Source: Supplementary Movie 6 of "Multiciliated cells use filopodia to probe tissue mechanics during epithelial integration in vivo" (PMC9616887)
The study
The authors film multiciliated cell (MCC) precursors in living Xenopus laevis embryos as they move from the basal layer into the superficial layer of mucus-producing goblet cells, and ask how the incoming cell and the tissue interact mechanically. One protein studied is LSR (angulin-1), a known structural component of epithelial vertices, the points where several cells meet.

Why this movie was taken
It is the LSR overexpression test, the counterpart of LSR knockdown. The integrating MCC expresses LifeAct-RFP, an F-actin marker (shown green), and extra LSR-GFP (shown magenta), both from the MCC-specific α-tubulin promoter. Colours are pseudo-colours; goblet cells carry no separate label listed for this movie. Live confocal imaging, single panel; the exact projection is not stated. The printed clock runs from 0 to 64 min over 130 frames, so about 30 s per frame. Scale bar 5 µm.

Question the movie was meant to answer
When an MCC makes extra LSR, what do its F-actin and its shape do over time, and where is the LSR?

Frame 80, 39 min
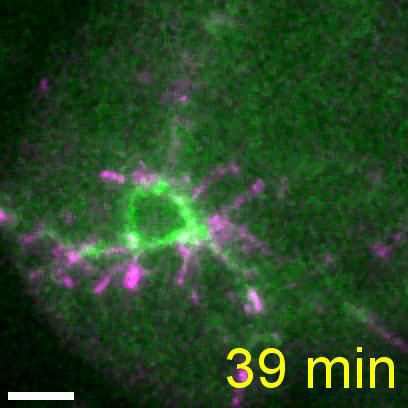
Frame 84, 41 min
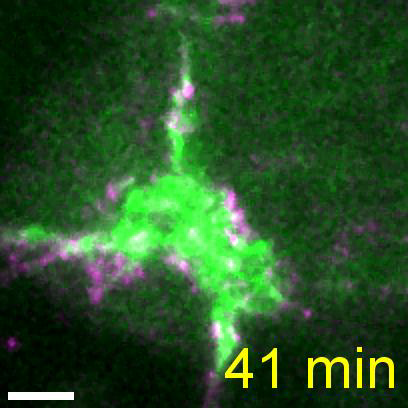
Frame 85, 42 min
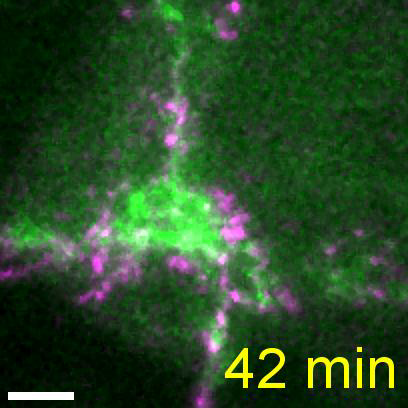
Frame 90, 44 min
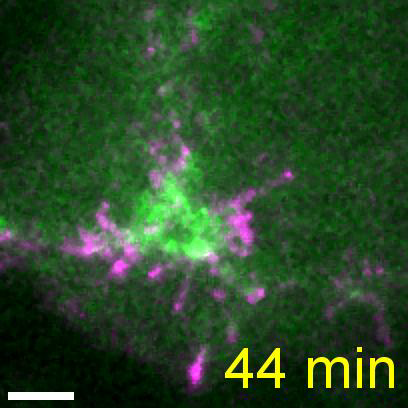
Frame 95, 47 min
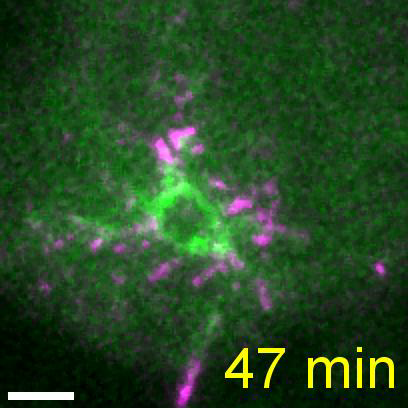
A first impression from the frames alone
One-frame F-actin surge fills the territory between the two probable vertices, roughly where the apical outline later widens. Seen: between 40 and 41 min the small LifeAct ring is replaced by an actin-rich mass of about 13 by 10 µm. It is asymmetric, extending toward the branched site and down one of that site's limbs. It halves within 30 s and is near baseline by 44 min, while LSR changes little. About 20 min later (frames 122-130) a wider, fainter rim spans the same two probable vertices. Inference: the surge may be a whole-cortex contractile or assembly pulse that mechanically or chemically marks the future apical territory, instead of an unrelated transient. Known: calcium-linked actin transients are reported in emerging MCCs, but the trigger here is unknown, and this is a single event in one cell.

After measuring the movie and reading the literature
Brief actin flash in one emerging ciliated cell
In the one cell filmed, the actin skeleton at the top of an emerging multiciliated cell flashed once at about 41 minutes to roughly three times its usual area for a couple of minutes, but the flash did not predict where the cell's surface later opened better than simple controls did.

The claim that needs testing first, that the flash marks where the apical surface will open, came out against. Registered on vertices, its footprint matched the final rim no better than the earlier ring simply dilated to the same area in 3 of 3 registrations (it was slightly better only with no registration), ranked fifth or sixth of 24 rotations, and lay about half outside the rim. Tests of cause (calcium or myosin reporters, blocking the pulse, z-stacks) cannot be run here.

The flash itself is real: one event, in one cell. This emerging multiciliated cell overexpresses LSR and opens a small actin ring at a vertex of the goblet layer. LifeAct area goes from 42 to 56 to 119 um2 in frames 82-84, falls to 75 and 57, and is about 40 by frame 92. It is the largest of 130 frames at five thresholds. Median background is steady while the ring, the gap to the neighbouring vertex and all three limbs brighten together, so it is not a gain jump. A plane slip is less likely but not excluded: the image moved several pixels in the same two frames and a lower-left area dimmed.

The first description needs correcting. The flash is not one frame long. LSR does change: its thresholded signal rises about 1.6-fold, peaking about a minute after actin. And weaker flares occur, one on the same side at 25-28 min.

The cell's visible outline is smallest in the flash frame, 8.7 um from a fixed centre against 10.7 um a minute earlier, and then relaxes. That fits a contraction pulse, but the outline had been shrinking already, so contraction is an inference at about even odds.

The gap to the neighbouring vertex was closing long before, from about 16 um at frame 52 to 5.6 um at frame 82 by hand estimate. Junction consumption, which the source paper describes, explains why the later rim spans both vertices.

Of the 2 other movies fast enough, none shows a whole-network flash: movie 11 has local flares with similar ratios over a very low baseline, movie 14 slower surges. Neither is a matched control, so a role for extra LSR is untested.

The source paper reports only ectopic filopodia, and Supp. Fig. 2h has no panel at 41 min. The nearest paper opened reports ~20 s calcium transients preceding MCC expansion; another reports calcium-driven MCC contraction with actin remodelling. What is left as new is a single actin record of such a flash and the delayed rise of LSR.

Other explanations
1. Flash marks the future apical territory (first reader). For: it spans A-B, where the rim later sits; slightly better than the dilated ring without registration. Against: equal or worse in 3 of 3 landmark registrations, rank 5-6 of 24 rotations; it also lights three limbs that never become apical; B was already approaching from f52-63. About 0.05.
2. Plane change, projection slip or display artefact. For: y movement and outline step in f83-84, dimming at lower left; a display or acquisition step exists elsewhere, at f48. Against: steady median background, graded decay, LSR lag; LSR puncta look sharp by eye; the matching figure panels are z-projections of the apical domain, though the movie's projection is unstated. About 0.2 as the main cause.
3. Lamellar/filopodial protrusion burst contacting vertex B, as in the paper's contact cycles. For: the gap box changes most (98 to 203), the edge is ruffled, the paper reports F-actin accumulating at the selected vertex. Against: all limbs brighten at once. About 0.2, and compatible with contraction.
4. Light-induced or wound response. No wound is seen and the ring later widens; not excluded. About 0.05.

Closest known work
PMC12274442 (opened; Nat Commun 2025), nearest: cell-autonomous ~20 s calcium transients in emerging Xenopus MCCs precede insertion and correlate with apical expansion in the next 30 min; blocking them impairs insertion and expansion but not anchoring or junction remodelling. Same: cell type, stage, brief event, widening follows. Differs: calcium, not actin, is the transient; the passages read show no actin flash.
PMC11942550 (opened in passages; IJMS 2025): calcium bursts cause MCC apical contraction, relaxation and re-expansion with actin network changes through non-muscle myosin. Same: contraction with actin remodelling. Differs: after intercalation, largely optogenetic, no LSR.
PMC9616887 (source, opened): actin accumulation at chosen vertices and MCC-driven junction collapse; no whole-network flash.
PMC12516192 and PMC10918254 (abstracts only): transient contraction or excitability in Xenopus epithelia.
Left as new: one LifeAct record of such a flash during emergence, and the ~1 min later rise of LSR.

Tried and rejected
Local median background made frame 84 (43.7 um2) look like frame 8 (42.2); the window was being filled by the flash itself, so global background was used. Global gain jump: rejected. Single corrupted frame: rejected by onset in f83 and decay to ~f92. Footprint as predictor of the rim: four registrations against dilated-ring and rotation nulls, not better overall; landmarks were hand-placed, rim traced automatically. The same excess-signal ratio finds the flash in the main movie (3.27) and flares in movie 11 (2.96, 2.54), so by that ratio alone the flash is not exceptional; movie 11's highest ratios rest on a very low baseline and its flares are local by eye. Not run: outline test on the earlier flares (edge out of frame), automated tracking of vertex B (intermittently labelled).

